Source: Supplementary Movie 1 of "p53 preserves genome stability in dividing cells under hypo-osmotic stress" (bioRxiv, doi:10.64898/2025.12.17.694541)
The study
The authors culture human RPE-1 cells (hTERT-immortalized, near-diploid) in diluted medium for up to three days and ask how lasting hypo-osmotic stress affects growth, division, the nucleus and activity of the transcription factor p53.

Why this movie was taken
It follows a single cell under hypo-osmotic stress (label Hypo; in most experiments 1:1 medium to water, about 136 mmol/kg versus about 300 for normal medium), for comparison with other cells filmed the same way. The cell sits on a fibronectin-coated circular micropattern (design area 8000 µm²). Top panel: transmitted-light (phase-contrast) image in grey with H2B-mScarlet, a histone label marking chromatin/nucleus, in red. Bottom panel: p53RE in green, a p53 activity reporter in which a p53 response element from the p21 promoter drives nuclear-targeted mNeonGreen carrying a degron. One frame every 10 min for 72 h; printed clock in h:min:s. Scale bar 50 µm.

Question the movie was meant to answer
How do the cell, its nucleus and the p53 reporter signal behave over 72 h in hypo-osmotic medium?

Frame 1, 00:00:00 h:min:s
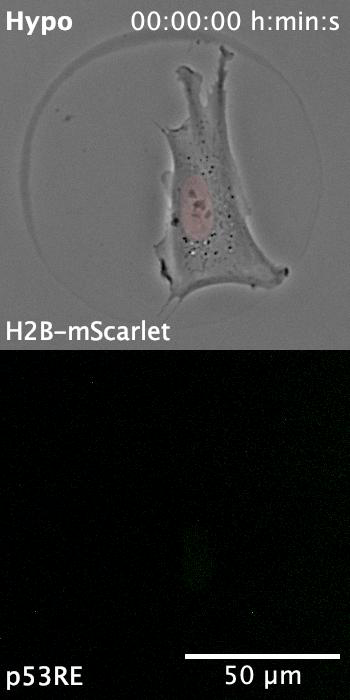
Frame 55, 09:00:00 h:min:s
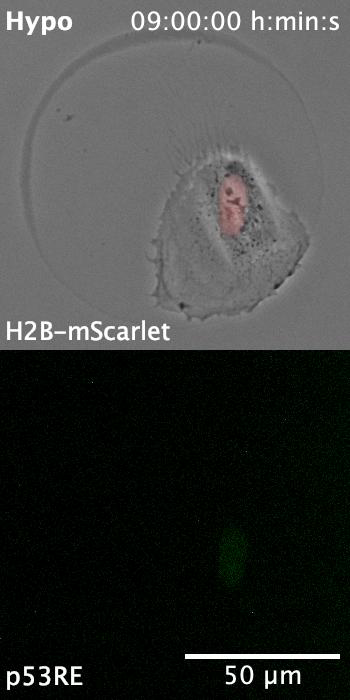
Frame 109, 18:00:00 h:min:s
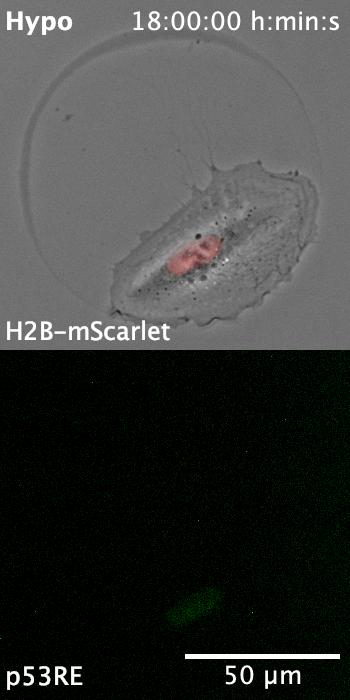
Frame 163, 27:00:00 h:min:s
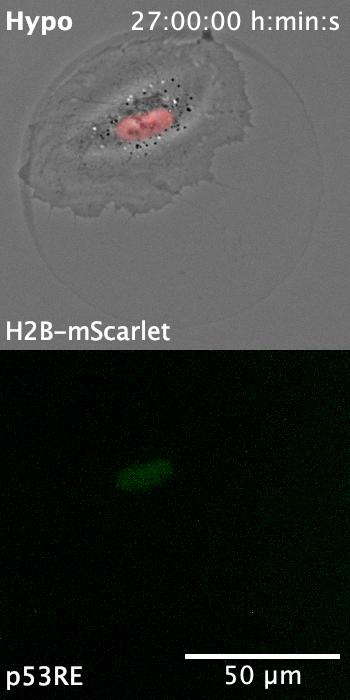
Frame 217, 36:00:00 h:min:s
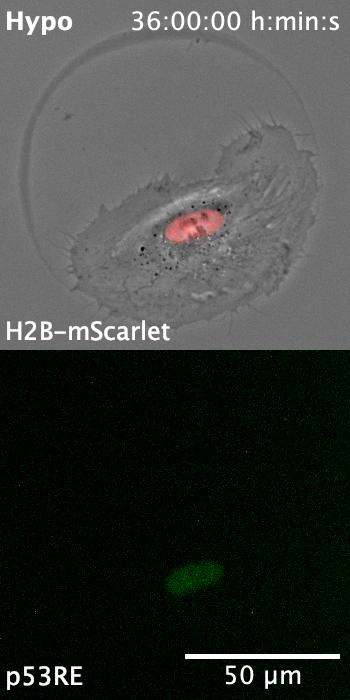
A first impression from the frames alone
Cell footprint roughly triples while the nuclear outline ends no larger than it began. Seen: the cell covers about a quarter of the island at 0 h and about three quarters at 72 h. The nuclear projected area falls and then only recovers to about 175 µm². Known: nuclear size usually scales with cell volume, and spreading normally flattens and widens a nucleus. Inference: either the cell grows without dividing while nuclear scaling fails, or it thins greatly at constant volume. If it thins, the lack of nuclear widening is itself puzzling, unless the nucleus lost volume or is shielded from flattening. Both would matter for lasting hypo-osmotic stress.

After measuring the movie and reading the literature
Undivided cell spreads 2.6-fold; nucleus dips, partly recovers
In 1 undivided cell in diluted medium the footprint grew about 2.6-fold over three days while the nuclear outline shrank early and only partly recovered, but the other undivided cell available did not do this, and neither cell volume nor nuclear height can be read from the movie.

What cannot be tested comes first: the movie holds no cell volume, dry mass or nuclear height, and the set holds no isotonic cell left undivided for 72 h. The cause is open. The pattern is seen in 1 cell and in 0 of 1 other undivided Hypo cell.

In that 1 cell the observation stands. Footprint rises from about 2,700 to 7,100 µm², 2.6-fold at any of three thresholds. The nuclear outline starts at 180-195 µm², falls to about 134 µm² at 18-37 h and averages 160 µm² in the last two hours; the closing 178 is a momentary high.

The puzzle drawn from it is weaker. The nucleus is not shielded from cell shape: once slow trends are removed, its area follows footprint (Spearman 0.56, best shifted null 0.28). Between 10 and 33 h, however, the raw relation is slightly negative. The early fall accompanies a contraction of the cell. A brightness step at the same time is shared by Movie 5, whose nucleus barely changes, though defocus may deepen the dip.

Cells settled for about two hours and were then given diluted medium before imaging, so frame 1 is a doubtful baseline. Spreading with limited nuclear widening is known (PMC8730821; PMC4177564), and arrested RPE1 cells can go on growing (PMC10912267). I favour slow spreading, with or without growth.

One residue speaks against geometry alone: at similar footprint the nucleus measured 182-195 µm² early and a median of 136 µm² after 10 h. Volume loss or a taller nucleus would do it. But the Movie 3 undivided cell's nucleus grows from 160 to 227 µm² with a steady footprint, the Movie 5 Hypo cell shows no such fall before dividing, and the isotonic importazole cell of Movie 6 does, from 174 to 137 µm². It is thus neither general nor specific to Hypo.

The paper shows this very cell in Supplementary Figure 6A and plots 60 non-mitotic Hypo nuclei in 6B: a shallow dip and recovery to about 1.1, described as 'minimal change'. Its fixed Hypo nuclei are smaller in volume (Supplementary Figure 5B), but most cells there have divided. I found no footprint measurement in what I read. The finding is real in one cell, half reported, and mostly ordinary. Footprints and nuclear heights for those 60 cells beside isotonic non-dividing ones would settle the rest.

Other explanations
Probabilities are for a contribution, so they may overlap.
1. Lasting nuclear volume loss in this cell (about 0.3). For: the shift above; the paper's fixed Hypo nuclei have lower volume and area at 72 h (Supplementary Fig 5B), though most cells there have divided (inference from the text). Against: non-mitotic mean of 60 cells returns to about 1.1; nucleus grows in the Movie 3 undivided cell; the Movie 5 Hypo cell before division shows no fall (170-178, then 171-175, then 192 µm² at 23-28 h).
2. Nucleus shielded from flattening (about 0.07). Against: detrended coupling 0.56 at lag 0-10 min.
3. Cell growth with failed nuclear scaling as the main cause (about 0.15). Needs volume or mass. The paper states that extended interphase reflects slower biomass accumulation, mildly against.
4. Pure thinning at constant volume as main cause of the footprint rise (about 0.3). Not testable.
5. Segmentation, display or focus: about 0.05 for the overall pattern, about 0.3 for part of the 5-10 h dip.

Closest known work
Nearest: PMC8730821 (passages read): nuclei flatten as cells spread, at constant volume, then become insensitive to further spreading. Same: the nucleus widens far less than the cell. Differs: isotonic cells, minutes to hours, no early shrinkage.
PMC4177564 (passages read): cell and nuclear projected areas are correlated and level off, at different values in different cell types. Same: coupling. Differs: here the relation shifts down after the first hours.
PMC10912267 (passages read): palbociclib-arrested cells, RPE1 among those tested, keep growing in G1. Same: enlargement without division. Differs: drug arrest, and size rather than footprint.
PMC10266764, PMC9410708, PMC10308086: seen only as search results, not opened.
Left as new: only the downward shift in nuclear area at similar footprint, in 1 cell.

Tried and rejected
Brightness step as cause of the dip: shared with Movie 5, area fall is not. Threshold artefact: two measures agree. Shielding: rejected by detrended correlation with circular-shift null. Same test elsewhere: Movie 5 0.46 before and 0.34 after division (null 95%: 0.20, 0.15); Movie 6 before division 0.16, not above its null of 0.19; so coupling is not shown in every cell.
Measurements against my reading: raw correlation 0.14 overall and -0.19 at 10-33 h; downward shift at similar footprint; no net spreading in the Movie 3 undivided cell.
H2B total intensity rises about 6-fold, but brightness shifts and label accumulation make it no guide to DNA content. Iso Movie 4 footprints are inflated by debris and pattern edge and were not used. The Movie 3 contour leaks a little into the printed clock and its first value is high; the absence of tripling is also plain by eye.

